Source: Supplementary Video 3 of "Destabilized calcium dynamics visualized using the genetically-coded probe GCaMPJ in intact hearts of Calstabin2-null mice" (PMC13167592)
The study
The authors use transgenic mice with the calcium sensor GCaMPJ only in heart muscle cells to image calcium in whole, isolated, perfused hearts. They test what Calstabin2, a protein that binds the calcium release channel RyR2, does under pacing and after ischemia-reperfusion.

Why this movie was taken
It gives a close-up of small areas of the surface of a perfused intact heart. The file has no caption; the text links Video 3 to a figure of a GCaMPJ heart lacking Calstabin2 (knockout) subjected to ischemia-reperfusion (30 min without flow, then flow restored; analysis covers early reperfusion), so this genotype and treatment are likely but not confirmed. GCaMPJ gets brighter when calcium rises. It is shown in false colour, apparently from dark blue (low) through green to red and white (high). Single panel. High-speed camera, 100 frames per second; playback speed, clock and scale bar not given. The heart is pressed gently against glass to limit movement; some motion may remain.

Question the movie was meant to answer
How does the calcium signal behave over time and space within small neighbouring areas of the intact heart?

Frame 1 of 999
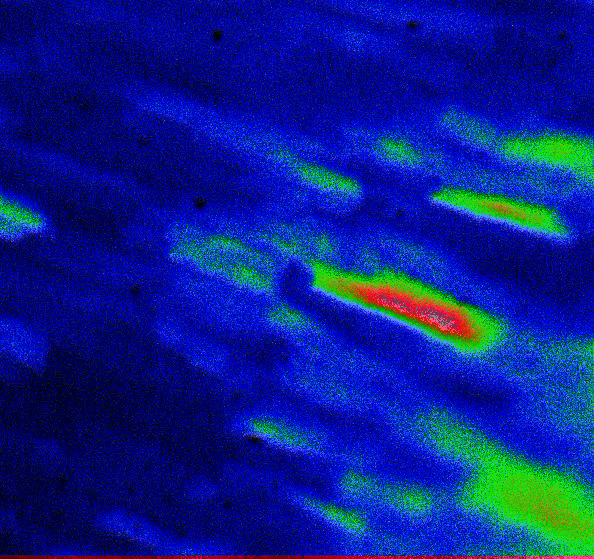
The surface of this heart is in a patchy calcium state: a few heart muscle cells hold a strong GCaMPJ signal while most of their neighbours are dim. The sensor is made only in cardiomyocytes, and the bright units are elongated and parallel, as expected of single myocytes or short runs of them lying along the fibre axis. The brightest one ends abruptly beside a dim area, so high calcium, or high sensor level, appears confined at the cell border.

Normally, gap junctions carry each action potential from cell to cell. Calcium entering through L-type channels opens RyR2 on the sarcoplasmic reticulum, the released calcium triggers contraction, and SERCA and the sodium-calcium exchanger then clear it, so neighbours rise and fall almost together. Calstabin2 is thought to help keep RyR2 closed between beats. The experiment asks whether calcium control fails locally, probably here without Calstabin2 and after ischemia-reperfusion, when leaky RyR2 and calcium overload could drive spontaneous release.

This frame does not show a uniform beat-wide rise. The bright cells could be overloaded, caught in a spontaneous wave, or simply richer in sensor or closer to focus; only their behaviour over time can separate these.

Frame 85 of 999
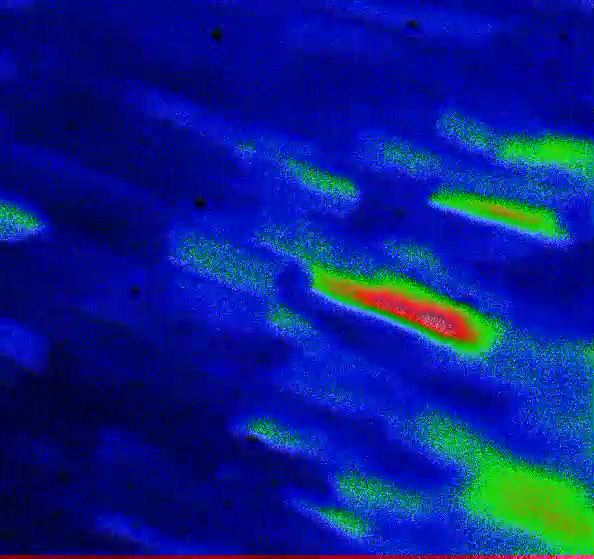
The heart muscle cells show no shared beat in these samples. Instead, weak calcium activity appears in individual dim cells. In one dim cell beside the brightest myocyte, a faint GCaMPJ patch shifts steadily along the fibre axis, away from the bright cell, for about 0.4 s (if each frame is 10 ms), then is lost. If the bright myocyte is about 100 µm long, the patch travels near 100 µm/s. That fits a calcium wave, in which RyR2 clusters fire their neighbours as calcium diffuses, and is far slower than an action potential. The myocyte across the dark gap brightens in two patches and then fades, while another cell flickers repeatedly, so release is probably local and unsynchronised.

The brightest cells hold almost constant signal, so a passing wave cannot explain them; sustained overload or richer sensor remains possible. Without a control heart, the waves cannot be attributed to Calstabin2 loss.

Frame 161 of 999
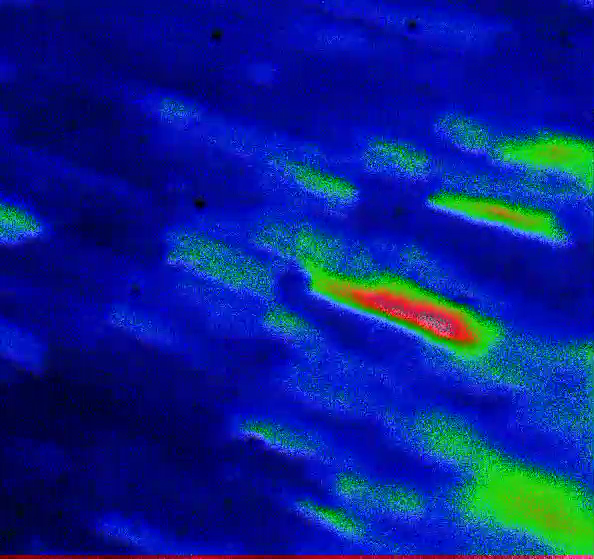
Several heart muscle cells now release calcium in their own waves, at different times and in opposite directions. In the dim cell along the near flank of the brightest myocyte, signal rises near the middle around frame 110 and spreads both ways along the fibre axis, reaching the ends within about 0.2 to 0.4 s at roughly 75 µm/s on the assumed scale. The same region fires again by this frame. Such two-way spread fits RyR2 clusters firing first inside the cell and recruiting neighbours on both sides.

Beside and just past the brightest cell's far end, a dim cell lights up at two places by frames 121 to 129. The outer patch moves back toward the inner one and they merge by about 145, as expected when two calcium waves meet. A third rise enters a large, moderately bright cell from the field edge and peaks inside it, so bright cells can still release calcium.

A shared action potential or tissue motion would hardly give such opposing directions. This strengthens the reading of RyR2 firing spontaneously from a loaded sarcoplasmic reticulum. Fresh faint patches in separate dim cells suggest many independent initiation sites. The brightest myocyte stays steady beside these waves, so they do not visibly trigger it.

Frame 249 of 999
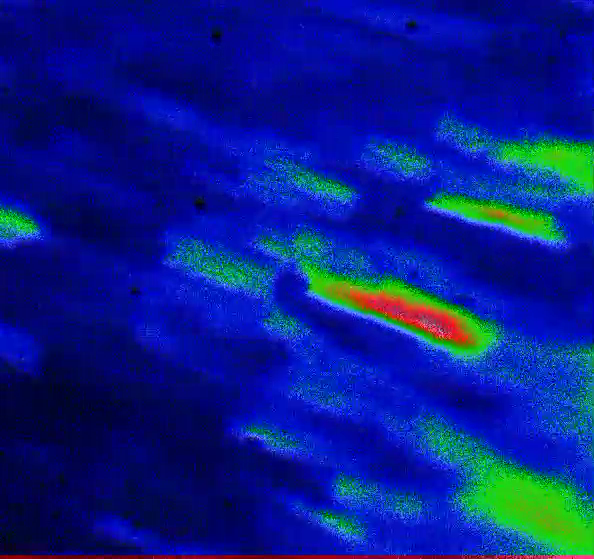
The heart muscle cells keep releasing calcium locally, and one cell now shows a release start and spread. In the myocyte across the dark gap, GCaMPJ signal rises first at the end facing the gap, is strongest there by frame 234, then spreads away from it along the fibre axis and weakens. RyR2 clusters at that end probably fired first and recruited the next ones by calcium diffusion. Entry from the cell beyond is an alternative, but the brightest myocyte stays nearly steady.

A dim neighbour shows a faint patch that retreats and fades, then a similar patch near the same place about 0.9 s later. If this is the same cell, its stores probably refilled through SERCA and RyR2 recovered from refractoriness within that time.

The myocyte at the field edge differs: its calcium climbs over roughly 0.4 s and remains raised, perhaps from slower removal or overlapping release. Rises and falls remain out of step, with no shared beat.

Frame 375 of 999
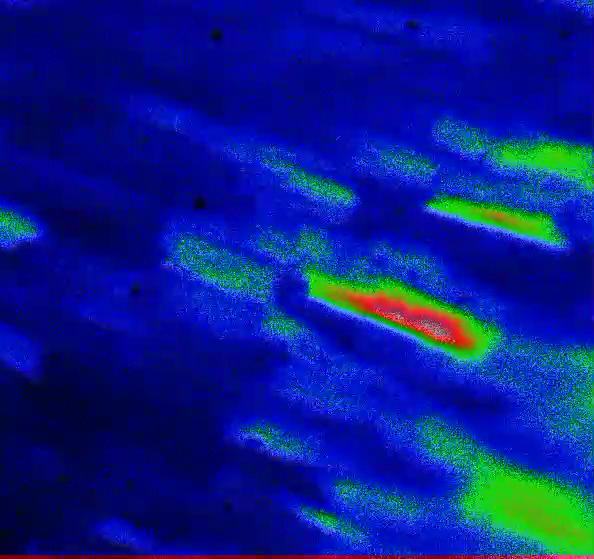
The heart muscle cells go on releasing calcium repeatedly, each at its own time, and the myocyte across the dark gap goes through another cycle. Its GCaMPJ signal sinks by frame 291, then rises on one flank near the gap and spreads along that flank by frame 333. At frame 354 the other flank is strongest at the gap end, about 1.2 s after that end's previous peak (at 10 ms per frame), then the signal spreads and weakens. The repeated start suggests a favoured release site, probably RyR2 clusters that fire whenever SERCA has refilled the store. The two flanks are out of step, so what I called one myocyte may be two lying side by side.

In a dim cell beside it, a faint patch travels away from the brightest myocyte for about 0.6 s, and another appears near the starting place by frame 333, which supports repetitive waves. The brightest myocyte stays nearly constant; overload and richer sensor still cannot be separated.

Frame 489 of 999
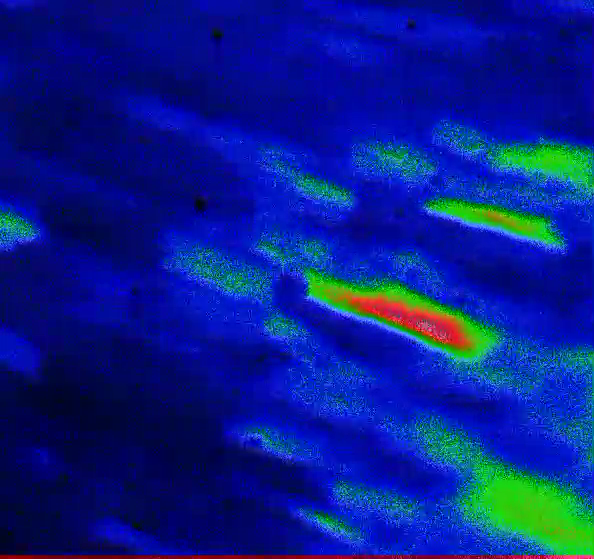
The heart muscle cells keep cycling calcium at their own rates, and one flank of the myocyte across the dark gap fires again from its favoured site. Its signal sinks by frames 413 to 432, is half-risen by 441 and strong at the gap end by 451 to 470, then spreads along that flank and weakens, about 1.1 s after its last release. The other flank, which carried its own wave before, stays quiet. That supports two cells lying side by side. Store refilling by SERCA and RyR2 recovery probably set each pace.

Small dim cells are much faster. The one near the second-brightest myocyte condenses in its middle and spreads to both ends about every 0.29 s, while another near the large field-edge myocyte takes about 0.6 s. Cells probably differ in calcium load or RyR2 sensitivity.

On the brightest myocyte's flank, a patch moves along the fibre axis from frame 451 to 489. The dim cell beside and past its far end makes a strong release from about 430, its second, 3.2 s after the first. The brightest myocyte barely changes, so these waves do not visibly recruit it.

Near frame 380 the dim areas brighten slightly together over about 0.15 s and fade over about a second, while the bright cells do not follow and no rhythm is reset. This could be light from deeper tissue or a recording effect; it is not a clear beat.

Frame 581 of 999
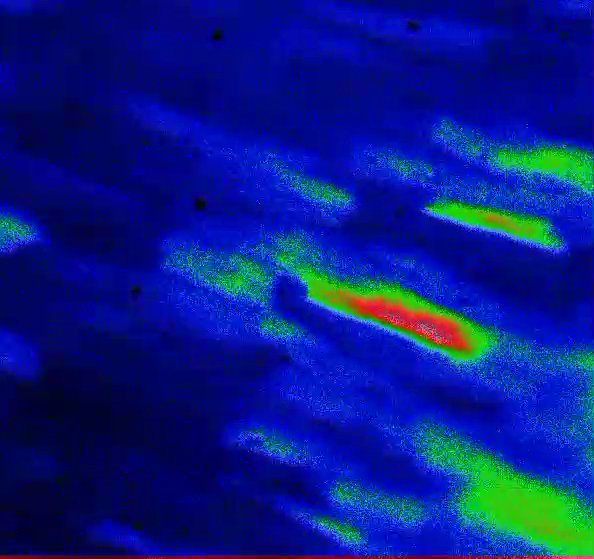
Both flanks of the myocyte across the dark gap start a release almost together. Its GCaMPJ signal stays weak until frame 550, rises beside the gap by about 563, and by 581 is stronger and extends along the cell. For the flank that has been firing regularly, this comes about 1.2 s after its previous release; the other flank last fired about 2.6 s ago. Such different intervals suggest two cells, or two separate release regions, whose rhythms happen to meet here.

On the other side of the gap, the dim flank cell also fires near 563, from its middle, and waves leave in both directions along the fibre axis. Its previous release came only about 0.6 s earlier and its rhythm is different, so the present overlap is probably coincidence, although brief coupling cannot be excluded.

The dim cell near the second-brightest myocyte condenses near 505, 535 and 563 and spreads and fades between, every 0.29 s. Such short cycles require fast refilling by SERCA and quick RyR2 recovery, as in a heavily loaded cell. Neighbours thus keep separate rhythms, while the brightest myocyte remains nearly constant.

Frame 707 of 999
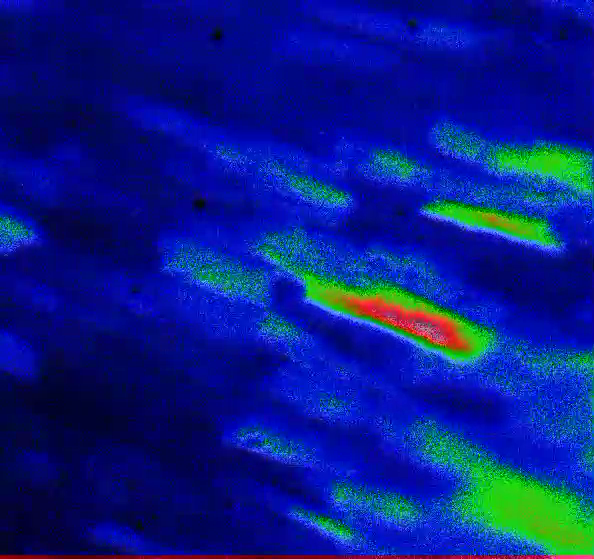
Weakly labelled heart muscle cells away from the bright group carry calcium waves too, so spontaneous release is not limited to cells with high signal. In one very dim cell, a faint GCaMPJ patch moves along the fibre axis from about frame 605 to 665, at roughly 75 µm/s on the assumed scale, then fades. A second dim cell is quiet until about 620, brightens along much of its length within about 0.2 s and fades by about 686. Earlier waves swept this cell from one end, so here RyR2 clusters probably fired at several sites together. Weak signal may mean little sensor or greater depth, not little calcium.

Across the dark gap, the wave on one flank of the myocyte reaches the far end by about 630, at up to 100 µm/s, and that flank dims. The other flank fires again at the gap end, half-risen by 665 and peaking near 681, about 1.0 s after its last release. By 707 the peak has moved inward, supporting a favoured RyR2 release site.

The dim cell near the second-brightest myocyte goes on cycling without a break every 0.29 s, so its short rhythm is stable rather than a passing burst. The brightest myocyte remains steady.

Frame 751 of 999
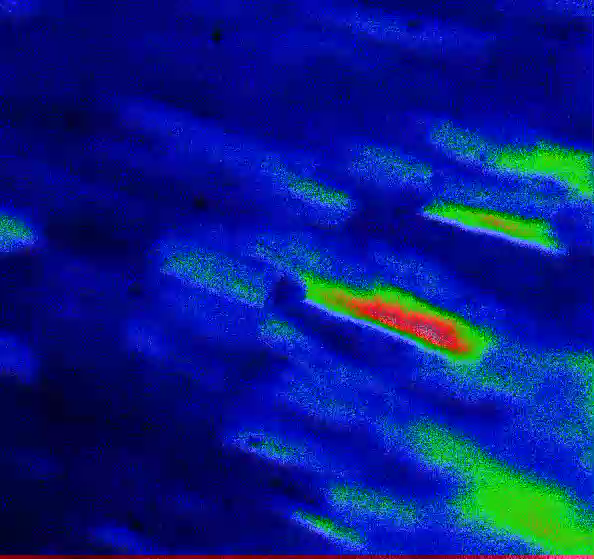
The heart muscle cells still run independent calcium waves, and one flank of the myocyte across the dark gap shows a full passage. Its GCaMPJ peak moves inward from the gap end at about 55 µm/s on the assumed scale, reaches the far end by about 745, then weakens there. By 751 the gap end is already half-way into its next release, only about 0.9 s after the last. Stores and RyR2 near the start have therefore recovered while the previous wave is just finishing at the other end.

Two very weakly labelled cells beside it carry faint patches in opposite directions along the fibre axis. One travels toward the bright group from 707 to 736; the other travels away from 722 to 751. Their estimated speeds, about 75 and 105 µm/s, fit RyR2-driven waves and argue against a shared front or tissue motion.

Beside and past the brightest myocyte's far end, the dim cell makes its third strong release, half-risen by about 729 and spreading outward, 2.8 s after its second. In a dim cell near the large field-edge myocyte, signal rises at one end by 729 while the earlier patch persists at the other.

The dim cell near the second-brightest myocyte keeps its 0.29 s rhythm. Recovery times thus differ about tenfold among cells in this small area, while the brightest myocyte stays steady.

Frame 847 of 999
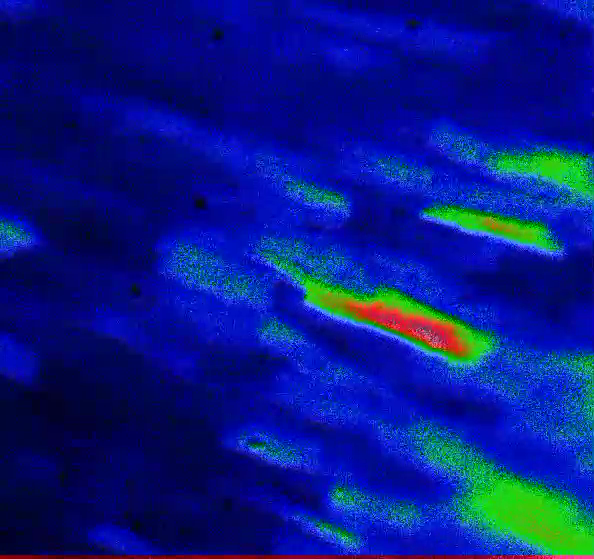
The two flanks of the myocyte across the dark gap release calcium one after the other. On the regular flank, GCaMPJ signal gathers just inside the gap end and peaks near frame 763, about 0.85 s after its last peak, the shortest interval so far. On the other flank a separate wave starts at the gap end by about 775, travels along it at about 70 µm/s on the assumed scale and reaches the far end by about 835 to 850. This second flank last fired about 2.1 s earlier. Because the flanks keep such different rhythms, two cells lying side by side are more likely than one.

The dim flank cell across the gap brightens at about the same time at 783 but rises alone at 847, beside the brightest myocyte's end, so its own RyR2 probably sets its timing. A very dim cell farther out finishes one wave moving away from the bright group by about 790. Its next starts inside the cell near 815 and spreads both ways, so its initiation site has shifted.

The dim cell near the second-brightest myocyte condenses at about 767, 793 and 825, keeping its rhythm of about 0.29 s. These different intervals suggest that refilling or RyR2 recovery varies between cells. The brightest myocyte's core stays steady.

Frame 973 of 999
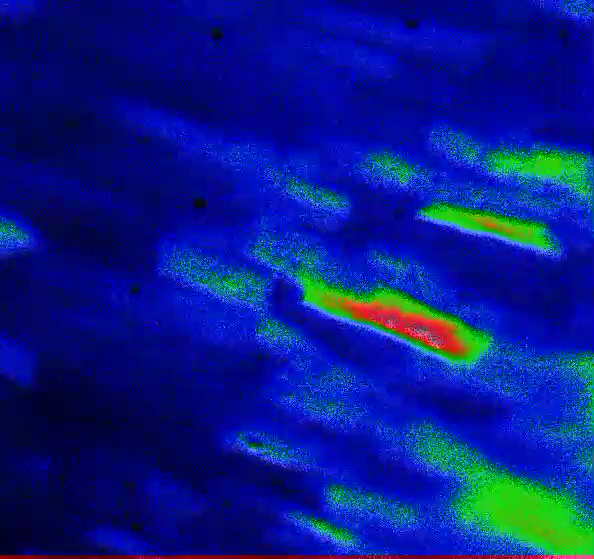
The regular flank of the myocyte across the dark gap releases calcium twice more from its favoured end. GCaMPJ signal peaks near the gap at about frame 863, spreads away and fades by 931, then returns at about 950 and moves inward by 973. Both intervals are about 1.0 s. With the 0.85 s interval before them, the last four average about 0.97 s, against about 1.19 s for the first four, so this site has sped up by roughly a fifth. Faster refilling by SERCA, rising cell calcium or more easily opened RyR2 could each cause that; calcium signal alone cannot tell which. The other flank, finished with its slow wave, starts no new strong release, again as expected of a separate cell.

The dim flank cell fires near 865 and again near 927, and the second wave reaches the cell's end beside the gap around 952. It meets its neighbour's release only by that travel time, so coupling remains unproven. In a very dim cell, a faint patch moves away from the bright group from about 889 to 910 at wave-like speed. The brightest myocyte stays steady, and no shared beat resets these separate rhythms.

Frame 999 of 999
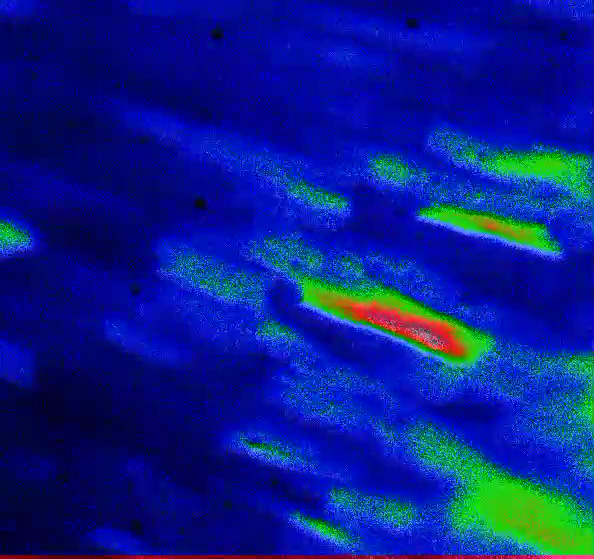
The heart muscle cells end the movie still cycling calcium independently. In the myocyte across the dark gap, the GCaMPJ peak leaves the gap end of the regular flank and spreads toward the far end over about 0.2 s, weakening as it goes, as expected of RyR2 clusters recruiting their neighbours. A very weakly labelled cell beside it was almost silent at 973 and brightens along much of its length from 986 to 999, so it does not share that timing.

The dim cell near the second-brightest myocyte spreads to its ends and fades from 977 to 990, then gathers signal again in its middle by 993 to 997. This is one more of the 0.29 s cycles it has kept throughout. A small cell near the large field-edge myocyte dims and recovers in the same interval, at a slightly faster rate of about 0.27 s.

Rates above 200 per minute are typical of severe overload elsewhere: in permeabilised rat hearts, injured myocytes fired about 131 waves per minute, or 254 with contraction blocked, and later settled at a high, static signal [PMC9842683]. The rapid cells and the steady brightest myocyte could be such stages, but this movie shows no cell passing from one to the other, so overload and richer sensor remain unresolved. No clear shared beat appeared; whether Calstabin2 loss causes this needs a control heart.

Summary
In a beating heart, an action potential opens L-type channels in every myocyte, RyR2 amplifies the calcium entry, and SERCA and the sodium-calcium exchanger clear it, so neighbours rise together. Another movie of this study shows such beats, with the whole field brightening about threefold. Over this movie's roughly 10 s (at 10 ms per frame), no such shared rise occurs. Instead, individual myocytes release calcium in local waves along the fibre axis, mostly at 55 to 105 µm/s if the brightest cell is about 100 µm long. This fits RyR2 clusters firing their neighbours from loaded stores. One flank of the myocyte across the dark gap fires repeatedly from one end, with peaks near 1.1, 2.3, 3.5, 4.6, 5.8, 6.8, 7.6, 8.6 and 9.6 s. Its other flank sends separate waves at about 3.0, 5.6 and 7.8 s, so these are probably two cells. Other cells cycle every 0.27 to 3 s, many from a site near their middle, and some waves run in opposite directions (about 1.1 to 1.5 and 7.1 to 7.5 s). The brightest myocyte's core stays constant within about 1%. Calstabin2 loss and reperfusion could favour such release, but this movie cannot show that they cause it.

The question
The movie answers this largely. In space, the calcium signal is divided by cell: waves spread within single myocytes and do not visibly recruit neighbours, while steady bright cells sit beside cycling dim ones. In time, each cell follows its own rhythm, and nearby rhythms differ about tenfold. Frames 110 to 160 show two-way and converging waves, 219 to 265 a start and spread, 665 to 751 a passage along a whole cell, and 953 to 997 rapid cycling. A ripple near 4 per second, less than a tenth as strong as the waves, and one faint rise near 3.8 s are shared by the dim areas; deeper beating or a recording effect could explain them. Without a scale bar, speeds are estimates, and uneven sensor leaves absolute calcium uncertain. Without a control heart under the same treatment or confirmed genotype, the role of Calstabin2 is not answered.

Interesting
First, the favoured release site fires faster late on, with intervals falling from about 1.2 s (first four) to 0.97 s (last four). Calcium loading, faster SERCA or more easily opened RyR2 could cause this. Confidence is moderate, as there are only eight intervals from one cell; longer recordings, then caffeine-measured store content and low-dose tetracaine, would test it.

Second, two small cells cycle without a break every 0.29 and 0.27 s while neighbours take 1 to 3 s. This is over 200 per minute, in the range of the high-frequency waves of injured, overloaded myocytes in perfused rat hearts (131 per minute, 254 with contraction blocked) [PMC9842683]. Confidence is high for the rhythm and low for its cause; raising or lowering external calcium, and staining for phosphorylated RyR2 in the same cells, would help.

Third, the brightest myocyte keeps steady signal and a sharp border. In those rat hearts, overloaded cells ended with high, static signal after their waves stopped [PMC9842683], so it may be overloaded, uncoupled and dying, or it may just be rich in sensor. Confidence is high for the steadiness and low for the meaning. A ratiometric sensor, a membrane-integrity dye, and dye transfer or connexin-43 staining would separate these.

